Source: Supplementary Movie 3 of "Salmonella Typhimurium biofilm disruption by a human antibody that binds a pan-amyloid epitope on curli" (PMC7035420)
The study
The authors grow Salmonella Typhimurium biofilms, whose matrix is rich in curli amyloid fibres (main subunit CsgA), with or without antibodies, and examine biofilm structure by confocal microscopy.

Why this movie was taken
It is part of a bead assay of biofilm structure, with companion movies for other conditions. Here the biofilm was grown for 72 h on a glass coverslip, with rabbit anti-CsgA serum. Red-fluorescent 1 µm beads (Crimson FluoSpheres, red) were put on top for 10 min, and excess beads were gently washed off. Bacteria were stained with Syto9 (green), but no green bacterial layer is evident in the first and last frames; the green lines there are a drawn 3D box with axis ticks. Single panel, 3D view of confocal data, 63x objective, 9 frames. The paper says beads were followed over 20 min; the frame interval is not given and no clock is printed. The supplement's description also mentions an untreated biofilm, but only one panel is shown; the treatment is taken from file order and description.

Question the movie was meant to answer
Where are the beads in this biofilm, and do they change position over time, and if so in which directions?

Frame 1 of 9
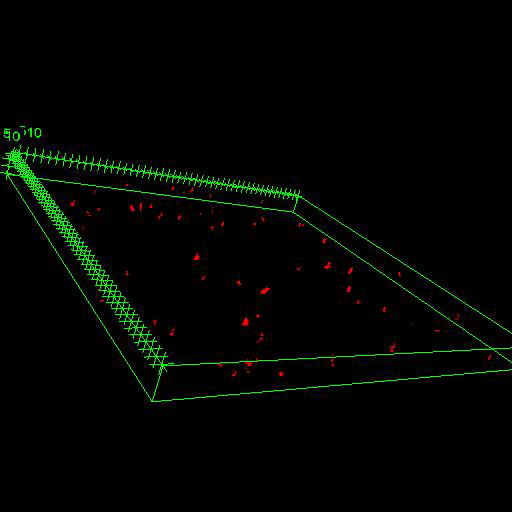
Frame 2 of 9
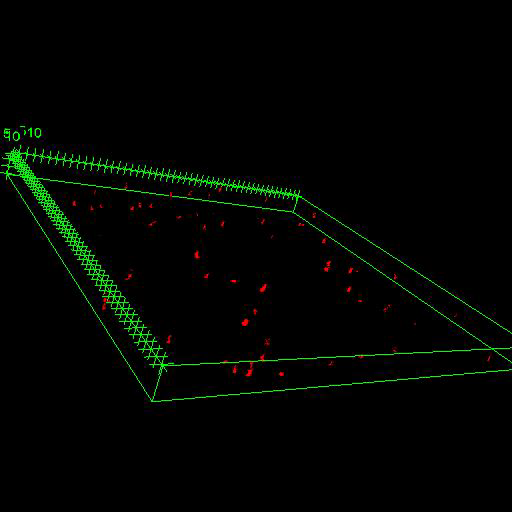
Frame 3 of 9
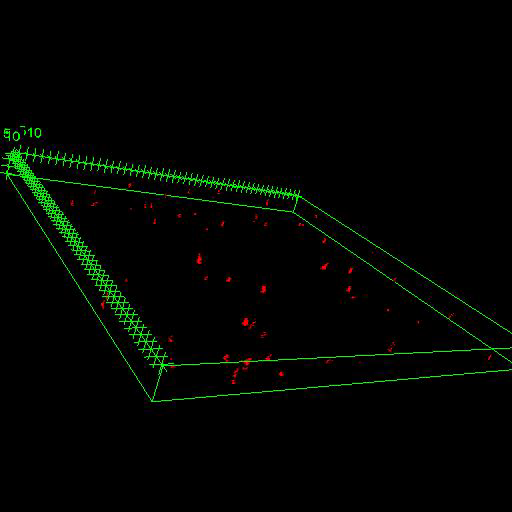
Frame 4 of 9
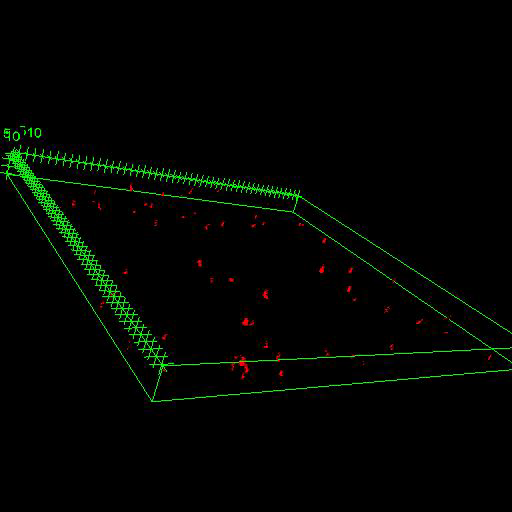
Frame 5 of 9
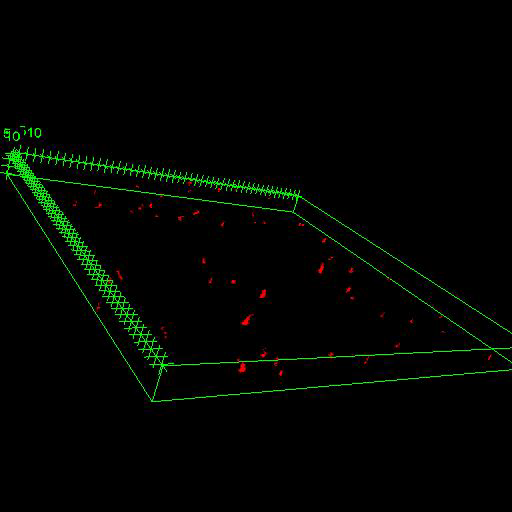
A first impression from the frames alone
A bead seems to be captured by the central cluster, then swings round it at a nearly constant distance. Seen: in frames 1-2 a small separate bead lies behind and to the right of the fixed cluster. In frame 3 a streaked spot lies about half as far away on the right. In frames 4-9 a spot stays at nearly that short distance while its bearing turns from the right (frame 4), through a diagonal tail (frame 5), to the rear (frames 6-9), fading in frame 8 and returning in frame 9. The cluster body does not move. Inference: this looks like approach, capture and then pivoting on a short flexible tether, possibly curli, another matrix polymer or a cell. The earlier notes call it a loosely held companion. The added point is the apparent approach followed by a limited radius and changing angle. Identity between frames 2 and 3 is not certain.

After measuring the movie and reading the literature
Wobbling bead near cluster; tethering not shown
In one film of a Salmonella biofilm, one small bead spot stays near a fixed clump of beads and changes side from frame to frame, but the tilted view hides its true distance and other beads wander as much, so capture and swinging on a tether are neither shown nor ruled out.

The tests this claim needs, a true 3D distance and continuous tracking, cannot be run: the movie is a tilted rendering with 9 frames. Capture and tethering are therefore unsupported, not refuted.

What is seen is one event. A fixed cluster (within about 0.6 px in 9 of 9 frames) has a separate spot 13-15 px away in frames 1-2. From frame 3 a streak or spot lies 6-9 px away, first to the right, then up-screen in frames 6-9, with frame 8 barely visible. The step from frame 2 to 3 is 12.8-14.1 px, against a median of 2.2 px, but no other separate spot is a nearer source.

The constant distance is a screen quantity. If the bead were level with the cluster, its distance would change from about 3.5 um to 9-10 um. The late offsets also follow the depth axis, so the bead could lie above or below. However, depth is free, and a constant radius of at least 4.3 um is possible. By the same token frames 3-9 could be as far as frames 1-2 (at least 6.6 um), so approach is not required. Adding 1.5 px of reading noise keeps the turn but raises the CV to about 0.2.

Mobile beads are common: 10 of 19 tracked beads wander by more than 2 px, and the companion's 4.7 px is within their range. Imaginary pivots mimic the pattern in 20-21% of placements for 2 of 7 movers, 8% for one, and 0-1% for four. Against my reading, a search that recovers the reported companion finds the pattern at only 2 of 11 fixed sites in this movie, one perhaps a bead's own wobble, and at 0 of 19 in the 3H3 movie. It is thus uncommon near fixed sites. With one field per condition, this says nothing about treatment.

The source paper already reports vertical and horizontal movement with anti-CsgA; Fig. 2 shows stills and counts, no tracks. The nearest opened paper, PMC7925071, uses the same bead assay, and considers dissociation, reassociation, diffusion and rapid up-down motion. Only this particular pairing would be new.

Verdict: a loosely confined bead near a stuck cluster, about 0.7; tether or adhesion to the cluster about 0.13, and the full capture story about 0.1. Cause and any link remain untested. Interest is low.

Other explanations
1. Capture, then a flexible tether or loose adhesion to the cluster, about 0.13. FOR: stays within 9 screen px for 7 of 7 frames 3-9; a constant radius of 4.3 um or more fits; pattern uncommon at other fixed sites (2 of 11, 0 of 19). AGAINST: if coplanar the distance varies about 3.5-10 um; no link seen; approach not required; movers without a pivot can mimic it.
2. Different beads before and after frame 2, about 0.2-0.25 as an identity question, overlapping with the best explanation. FOR: step of 12.8-14.1 px. AGAINST: no other source within 23 px.
3. Companion a few um above or below the cluster in late frames, about 0.5, overlapping. FOR: frames 6, 7, 9 along depth axis. AGAINST: frames 3-4 are about 7 px off that axis, at least 3.3 um away laterally or obliquely.
4. Common drift or flow, about 0.05. AGAINST: 9 of 19 tracked beads hardly move among movers.
5. Codec or display artefact as the whole account, about 0.03. FOR only for fine shape: 2 px chroma, saturation, merged blobs. AGAINST: steady box and cluster in frames 1-8.

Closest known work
PMC7925071 (opened), nearest known. Same: 1 um glyoxylate beads in S. Typhimurium biofilm, inverted sealed coverslip, Leica SP5 63x, about 20 stacks in about 20 min; heterogeneous bead motion, dissociation and reassociation, passive diffusion and fast up-down movement considered. Differs: csgBA mutants, no anti-CsgA serum; no bead-to-cluster capture in the passages read. Left as possibly new: only this one pairing, which is not shown to be a link. PMC7035420 (opened), source: general movement only. Not opened, search listings only: PMC5491521 (bacteria on reversible tethers), PMC6187709 (tethered particle motion on DNA), PMC7864955 (particle tracking in biofilms).

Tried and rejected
Peak finding failed on merged or faint companions in frames 5, 8, 9, so masked and hand readings were used. The frame-8 masked value in a check (135 units) was rejected as residual signal. First camera fit gave no output, redone in a check. First pair search failed its positive control and counted neighbour switching and box lines (1 of 2 in Movie 3, 6 of 26 in Movie 2); replaced by a check, which finds the reported companion in 6 frames. Its thresholds were set once and not varied. An earlier statement of mine that geometry refutes a fixed distance was too strong and is withdrawn: depth is free. Movie 1 jitter rejected (146 contaminated tracks).

